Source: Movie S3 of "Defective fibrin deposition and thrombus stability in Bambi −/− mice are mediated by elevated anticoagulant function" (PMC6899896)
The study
BAMBI is a transmembrane protein related to TGF-β type I receptors, present on platelets and endothelial cells. The authors injure small arteries in the cremaster muscle of living, anaesthetised mice with a pulsed laser, film the response by intravital microscopy, and test what BAMBI does in it.

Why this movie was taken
It compares mice with and without Bambi, each with or without hirudin, a thrombin inhibitor injected through the jugular vein. Four panels: left (blue frames) Bambi+/+, right (red frames) Bambi-/-; top without hirudin, bottom with hirudin. Each shows a cremaster arteriole in brightfield (grey) with platelets in green (DyLight 488 antibody to platelet GPIbβ). Fibrin is not shown. 63× water-immersion objective. Timer top left of each panel (hours:minutes:seconds.milliseconds), running from 0 to about 4 min; panel clocks differ slightly. Scale bar 10 µm, bottom left.

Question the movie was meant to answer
How do platelets behave at the injury site over time in each genotype, and does blocking thrombin change this in either one?

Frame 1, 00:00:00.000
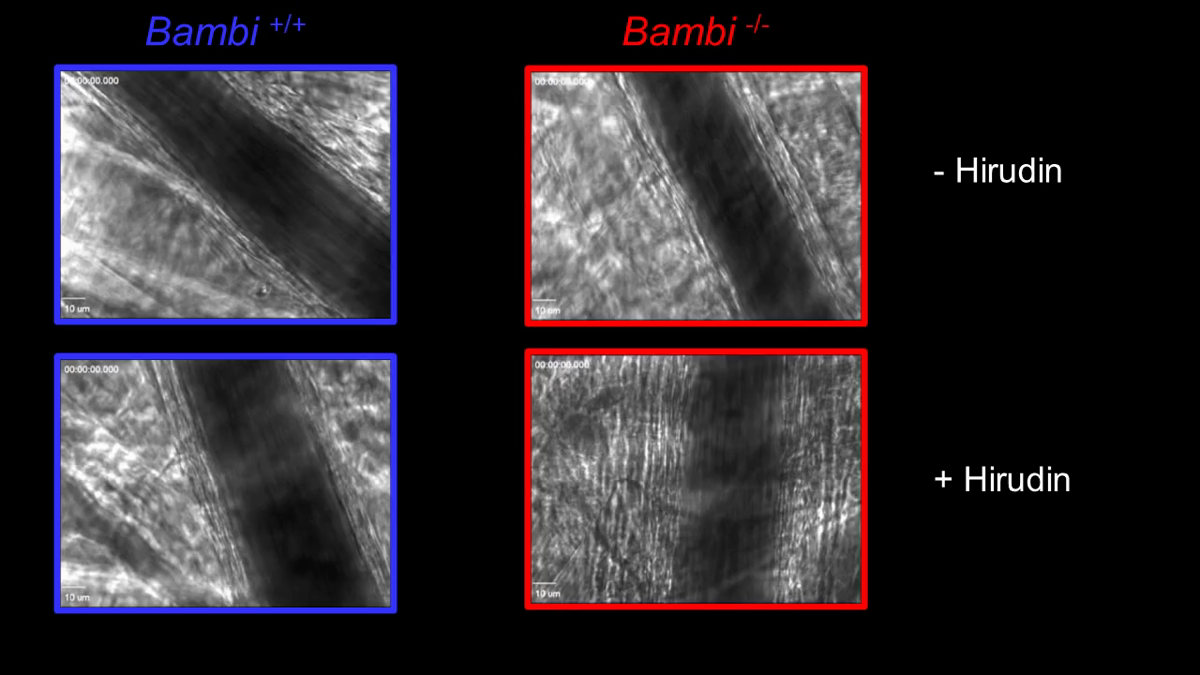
Each panel shows a cremaster arteriole carrying fast blood through a wall of endothelium wrapped in smooth muscle, set in skeletal muscle. Red cells fill the lumen and their haemoglobin absorbs light, so the blood column is dark, with streaks along its axis where moving cells blur. Healthy endothelium keeps platelets from sticking, in part through nitric oxide, prostacyclin and thrombomodulin, which diverts thrombin from clotting. In other work with this model, laser injury activates the endothelium and exposes tissue factor activity. The thrombin produced activates platelets through protease-activated receptors (PAR3/PAR4 in mice) and makes fibrin that helps anchor them, while ADP and thromboxane recruit more through integrin αIIbβ3.

The experiment asks whether BAMBI, on platelets or endothelium, affects how a thrombus grows or holds together, and whether that effect needs thrombin, which hirudin blocks directly. Whole-animal knockout alone cannot say which cell type matters.

At time zero all four arterioles look open, with no GPIbβ-labelled platelet aggregate on any wall. Circulating platelets carry this receptor too, but are probably too fast and dispersed to register. The system is therefore at baseline, either before injury or before detectable accumulation; the frame shows no genotype or hirudin effect yet.

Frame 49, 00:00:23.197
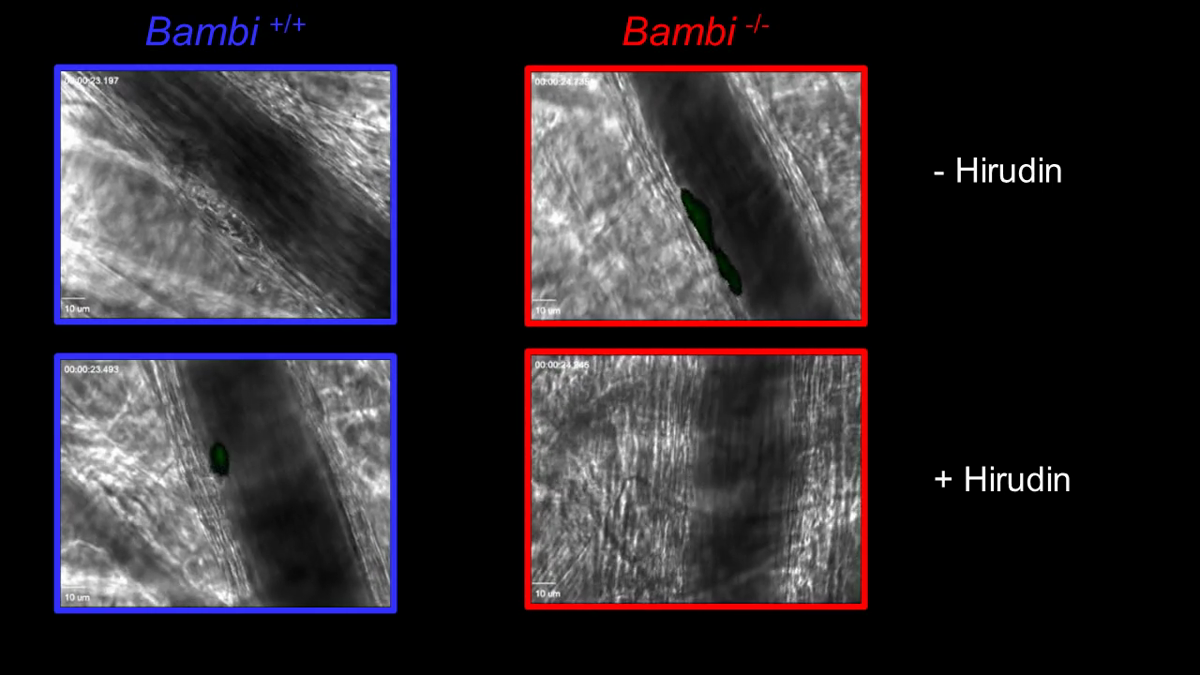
The arterioles have gone from rest to the first seconds of a haemostatic response. All four stayed quiet for most of the interval, so time zero was probably a pre-injury baseline, and the laser probably fired at about 20 s.

In the untreated Bambi-/- vessel, platelets now line one wall in a long, thin GPIbβ-positive layer that was absent a few seconds earlier. Such speed implies capture of circulating platelets by freshly altered endothelium. In the untreated Bambi+/+ vessel the wall has turned rough and granular, and small irregularities reach into the lumen. This is probably injured endothelium, perhaps with early adherent cells, though no platelet signal registers yet.

With hirudin, a small Bambi+/+ cluster has still attached, suggesting that first adhesion does not strictly need thrombin if inhibition is complete. The Bambi-/- vessel shows no lasting aggregate. Injury timing and severity may differ between vessels, so these differences cannot yet be credited to genotype or drug.

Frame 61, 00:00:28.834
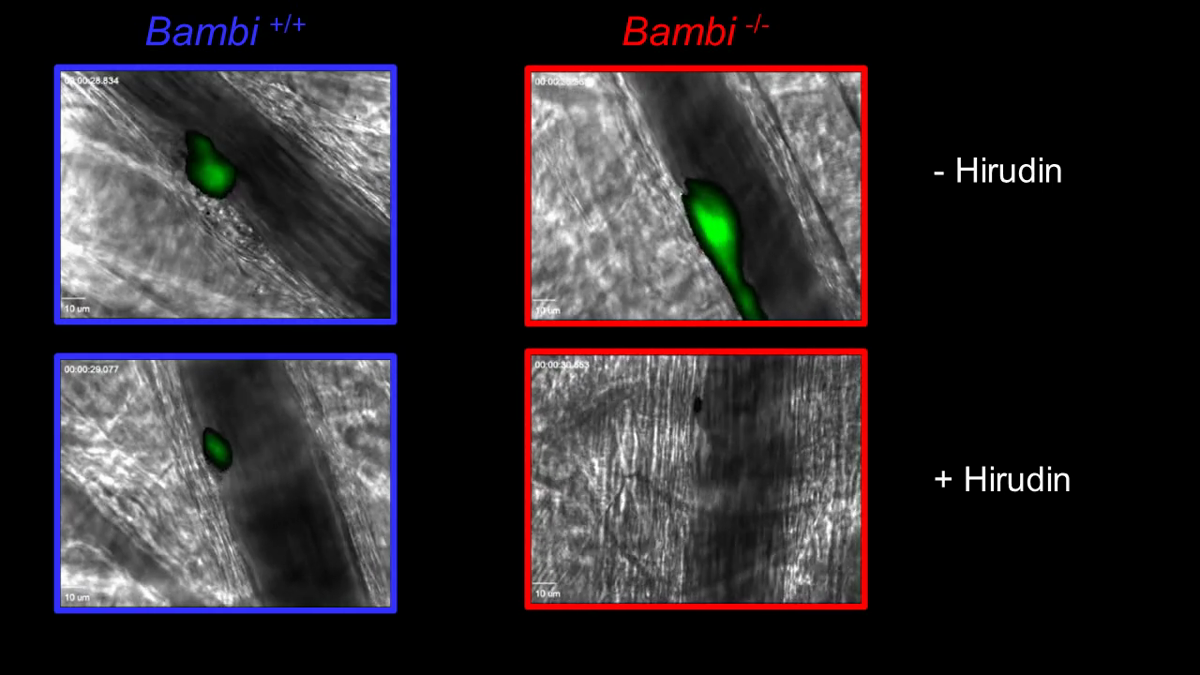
Both untreated arterioles are now in rapid platelet recruitment, while with hirudin platelets attach but do not stay. In the untreated Bambi+/+ vessel, platelets build from no signal to a compact mound in under six seconds, next to the granular wall, which supports reading that wall as injured. In the untreated Bambi-/- vessel the thin layer thickens into a teardrop with a tail along the wall, probably drawn downstream by flow. GPIbβ signal brightens most in its core, reporting more platelets stacked there, not activation itself. Thrombin, ADP and thromboxane probably drive this platelet-on-platelet growth.

With hirudin, the Bambi+/+ cluster almost disappears, then a new one forms at the same spot, so the earlier "attached" cluster was transient. A thin Bambi-/- streak also appears and is mostly lost. Weak platelet bonds yielding to shear would explain this. The larger Bambi-/- thrombus had a head start, so size alone does not yet show a genotype effect.

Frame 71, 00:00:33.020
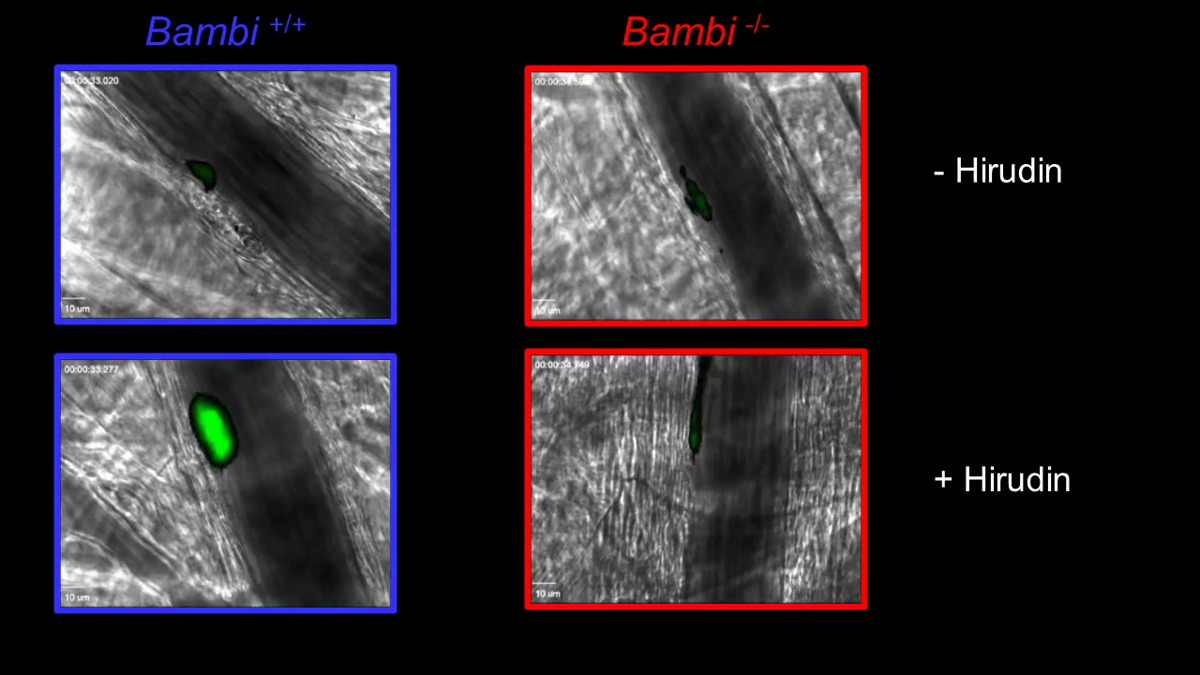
Both untreated arterioles have just shed almost all of their platelets, so their fast early aggregates were poorly anchored. The Bambi+/+ mound and the larger Bambi-/- teardrop each vanish within about 1.4 s while the wall stays in view, too fast for platelets detaching singly. Embolization is the likely cause: flow drag on the growing mass outran its bonds, probably before integrin links and fibrin (not imaged) had matured. Small, dim GPIbβ-positive clusters then re-form at the same sites, so the wall still captures platelets.

With hirudin, the Bambi+/+ cluster instead grows steadily into a dense mound. This corrects my earlier statement that platelets with hirudin do not stay. ADP, thromboxane or residual thrombin could sustain this growth; in other work, laser-injury thrombi grow similarly for their first 30 s with hirudin [PMC13004377]. In the Bambi-/- vessel with hirudin, a compact cluster further along the wall is lost within about 1.4 s, and a thin streak lies on the wall now. Because both untreated genotypes embolize, instability alone does not yet distinguish them.

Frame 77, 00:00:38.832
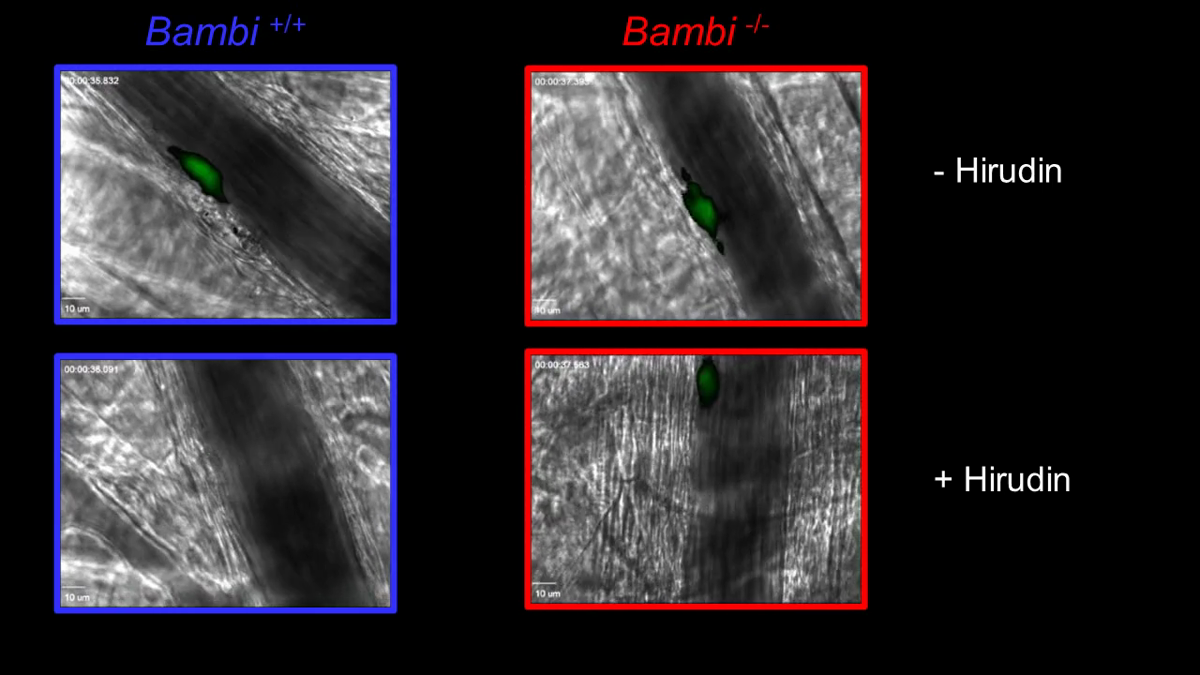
The Bambi+/+ arteriole with hirudin has now shed its whole thrombus. The dense mound lengthens slightly along the wall, then disappears within about 1.4 s, leaving no detectable GPIbβ signal. Strong signal thus meant many stacked platelets, not firm anchorage, so the steady growth I described earlier was not stability. Because so little stays behind, the bonds to the wall probably failed. Low thrombin, and so little fibrin, could explain that, but the untreated thrombi also broke away.

Both untreated vessels are rebuilding. In about 2.8 s by the panel clocks, which now read 35.8 s in the untreated Bambi+/+ panel, their small, dim clusters become larger and brighter, with thin extensions along the wall, so the injured site still captures platelets after embolization.

In the Bambi-/- vessel with hirudin, the streak gives way to a small cluster, and 1.4 s later a larger one lies about 11 µm further along the same wall. Either loosely bound platelets slid with the flow while more joined, or one cluster was lost and another caught. All four vessels have now lost and recruited platelets, so no genotype difference is clear yet.

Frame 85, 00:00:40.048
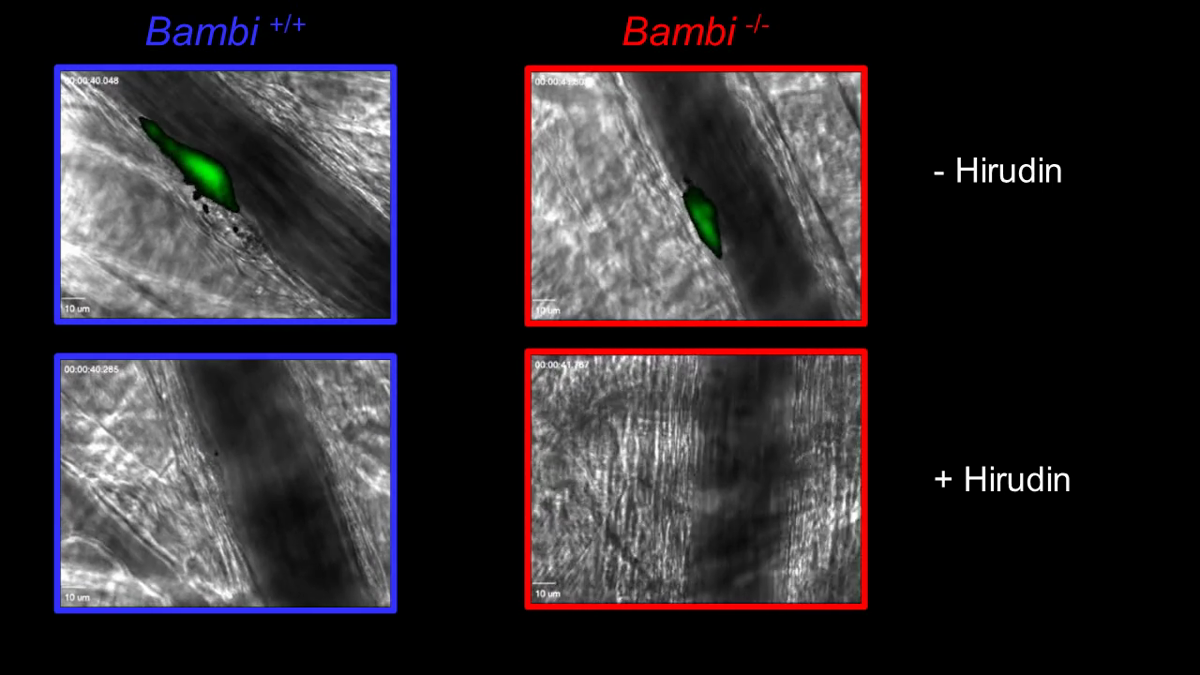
Without thrombin blocked, both arterioles now keep and build their second thrombi, whereas with hirudin platelets again attach and are lost. By the panel clocks this took about 4.2 s.

In the untreated Bambi+/+ vessel, the platelet mass enlarges and its GPIbβ signal brightens as more platelets stack in its core. A separate small cluster appears along the wall and soon joins it as a tail, so the adhesive surface extends beyond the mound. Small dim patches also develop in the granular injured wall, perhaps platelets lodged there. The untreated Bambi-/- thrombus becomes more compact and brightens modestly, then changes little.

With hirudin, a Bambi+/+ cluster forms, grows for about 1.4 s, then shrinks to a speck. The Bambi-/- cluster disappears within one 1.4 s step, probably detaching or sliding on out of view. This contrast fits thrombin strengthening anchorage, but the earlier untreated emboli mean seconds of retention cannot prove it.

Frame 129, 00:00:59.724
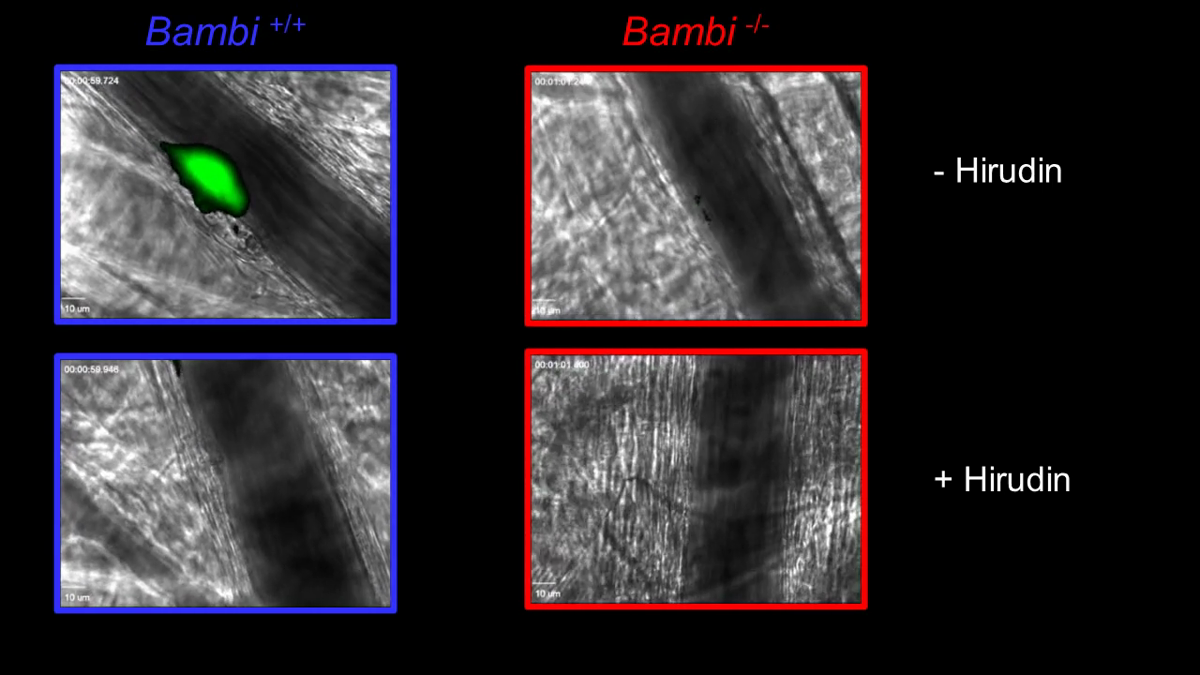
The untreated arterioles now diverge: the Bambi+/+ thrombus consolidates while the Bambi-/- thrombus breaks up.

In Bambi+/+, platelets stack until GPIbβ signal fills most of a broader mound, whose base spreads over part of the granular injured wall. Its thin tail persists to about 53 s, then breaks off within 1.4 s, leaving a fragment along the wall but not taking the mound with it, so anchorage is probably stronger in the core.

In Bambi-/-, the thrombus loses about 85% of its GPIbβ signal within one 1.4 s step at about 45 s. A thin, dim streak stays on the wall, so the mass probably tore between platelets rather than at the wall. That remnant then thins over about 10 s to specks by the mid-50s, as piecemeal loss outpaces recruitment.

With hirudin, a Bambi+/+ cluster lengthens along the wall, then is almost all lost in one step, within about 6 s of forming, and only a brief speck appears in Bambi-/-. The untreated knockout thus resembles the thrombin-blocked vessels. Weaker local thrombin activity, perhaps from a more anticoagulant endothelium, could explain this, as could defective platelet bonding or milder injury; these single vessels cannot decide.

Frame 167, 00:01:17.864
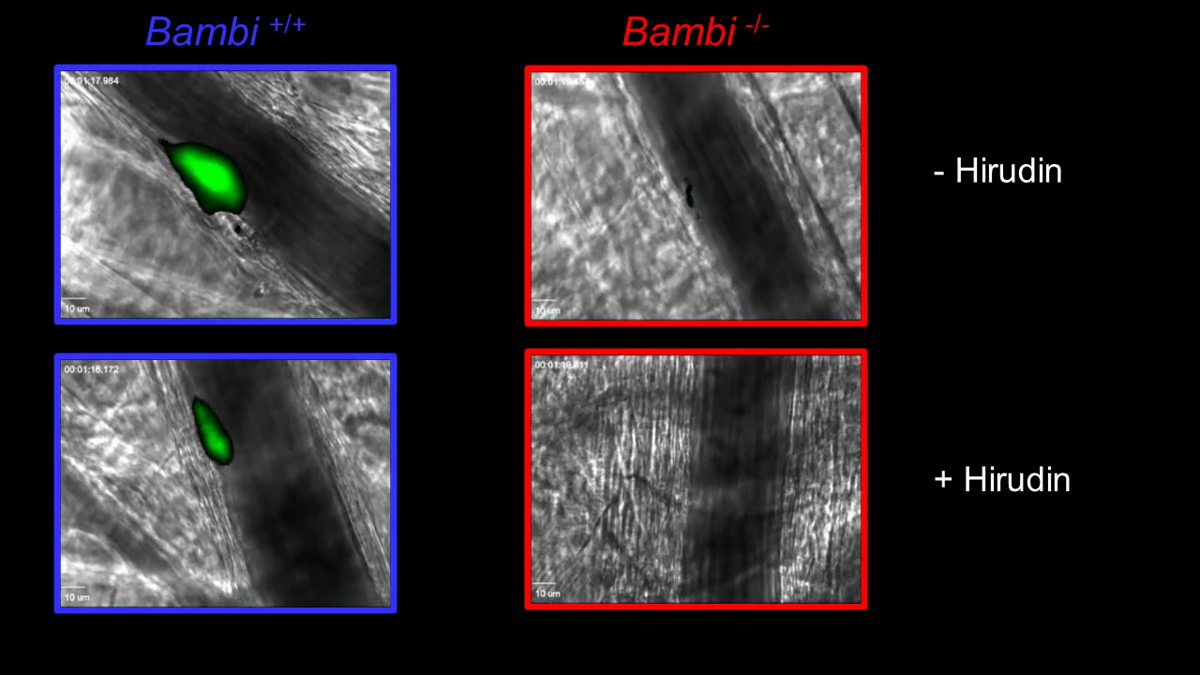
The untreated Bambi+/+ thrombus has reached a plateau. Its platelets hold the same site for 18 s with only slight rounding of the mound, so either recruitment balances loss or few platelets now exchange. The display is near its maximum in the core, so further packing there could go unseen.

In Bambi+/+ with hirudin, platelets start a new cycle. Specks and one brief cluster give way by about 1:07 to a thin streak, then to two separate clusters. The further one retreats along the wall and is gone by 1:14, shed or carried out of view, while the nearer one stays and grows. A smaller lobe then builds on its end and fuses with it, making one compact, elongated mound by 1:18. Thrombin blockade therefore still leaves capture and growth intact; retention is what has failed so far.

Both knockout arterioles stay almost bare. The untreated one loses its last specks by about 1:07 and regains only a faint one at 1:18. My earlier likening of it to both thrombin-blocked vessels now fits only the Bambi-/- one. Reduced thrombin alone may not explain so little recruitment, although the injury may simply have been milder or quieted sooner.

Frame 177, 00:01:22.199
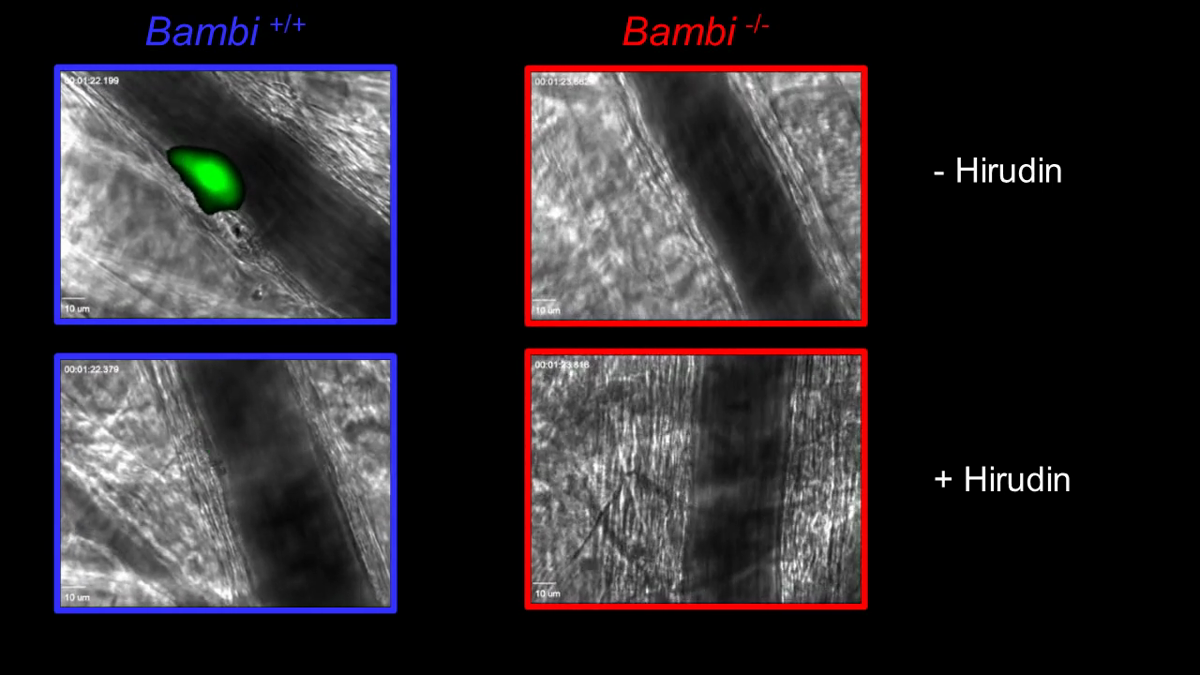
Thrombin-blocked Bambi+/+ platelets again build a thrombus and lose it whole, while the untreated Bambi+/+ thrombus holds. With hirudin, the mound enlarges over about 3 s and still shows two bright lobes, the mark of the smaller lobe that fused into it. A small point then extends along the wall from the end opposite that lobe, and within the next 1.4 s, by 1:22, almost all signal is gone. As in the earlier embolus, so little remains that the break was probably at the wall, where drag on the growing mass outran its bonds. Scarce fibrin or weaker thrombin-driven activation could explain this.

The untreated Bambi+/+ mound changes only at its thin end, where a dim wisp is replaced by a blunter, slightly brighter edge, so its rim still remodels around a retained core.

In the untreated Bambi-/- vessel, the faint platelet speck enlarges briefly and is lost by about 1:22. The wall can still catch platelets, but growth does not take hold. The Bambi-/- vessel with hirudin stays bare.

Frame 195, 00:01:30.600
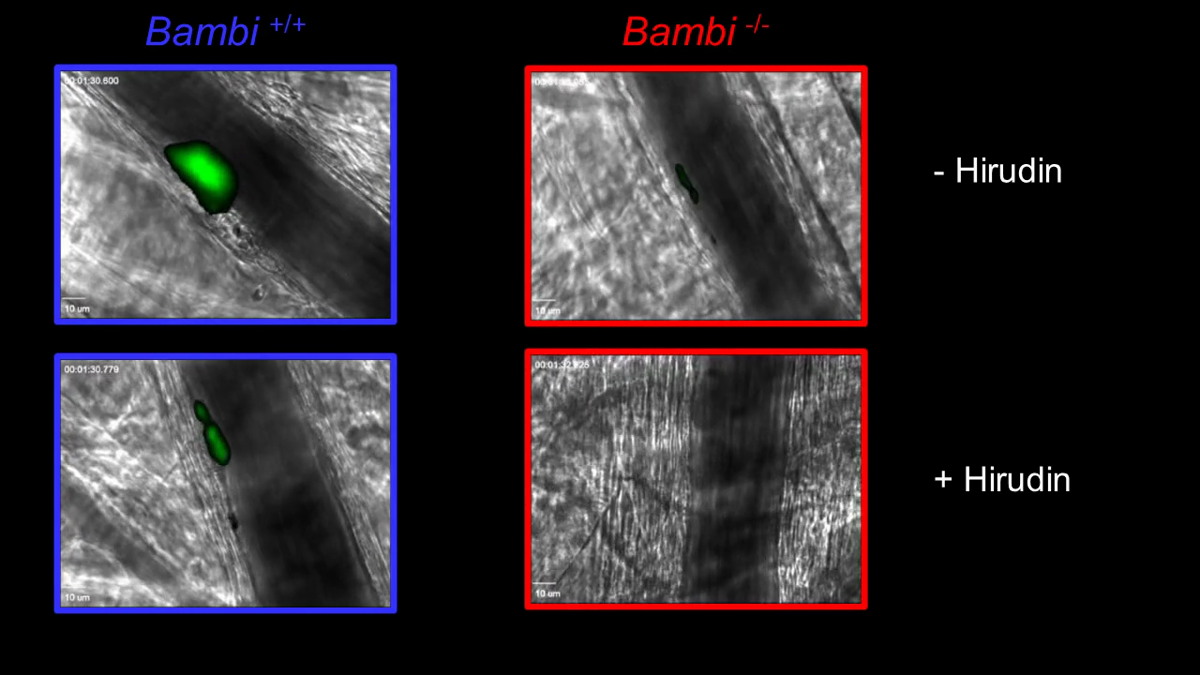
Platelet capture has restarted in two arterioles, so their walls remain adhesive about a minute after the probable injury. In Bambi+/+ with hirudin, a speck appears within about 1.4 s of the embolus, spreads into a streak along the wall by about 1:27, then thickens and brightens into two joined lobes as platelets accumulate. The two-lobed form recurs, so the wall may have two adhesive patches. Such quick regrowth shows that detachment did not remove what captures platelets, and again points to retention as the weak step.

In the untreated Bambi-/- vessel, platelet specks come and go until about 1:29, then a small cluster lengthens into a thin streak. This weakens my earlier suggestion that the injury had simply quieted. Its GPIbβ signal stays dim, so few platelets have stacked.

The untreated Bambi+/+ thrombus keeps its core and broadens at its tapered end, probably by adding or rearranging platelets there. The Bambi-/- vessel with hirudin gains no lasting aggregate.

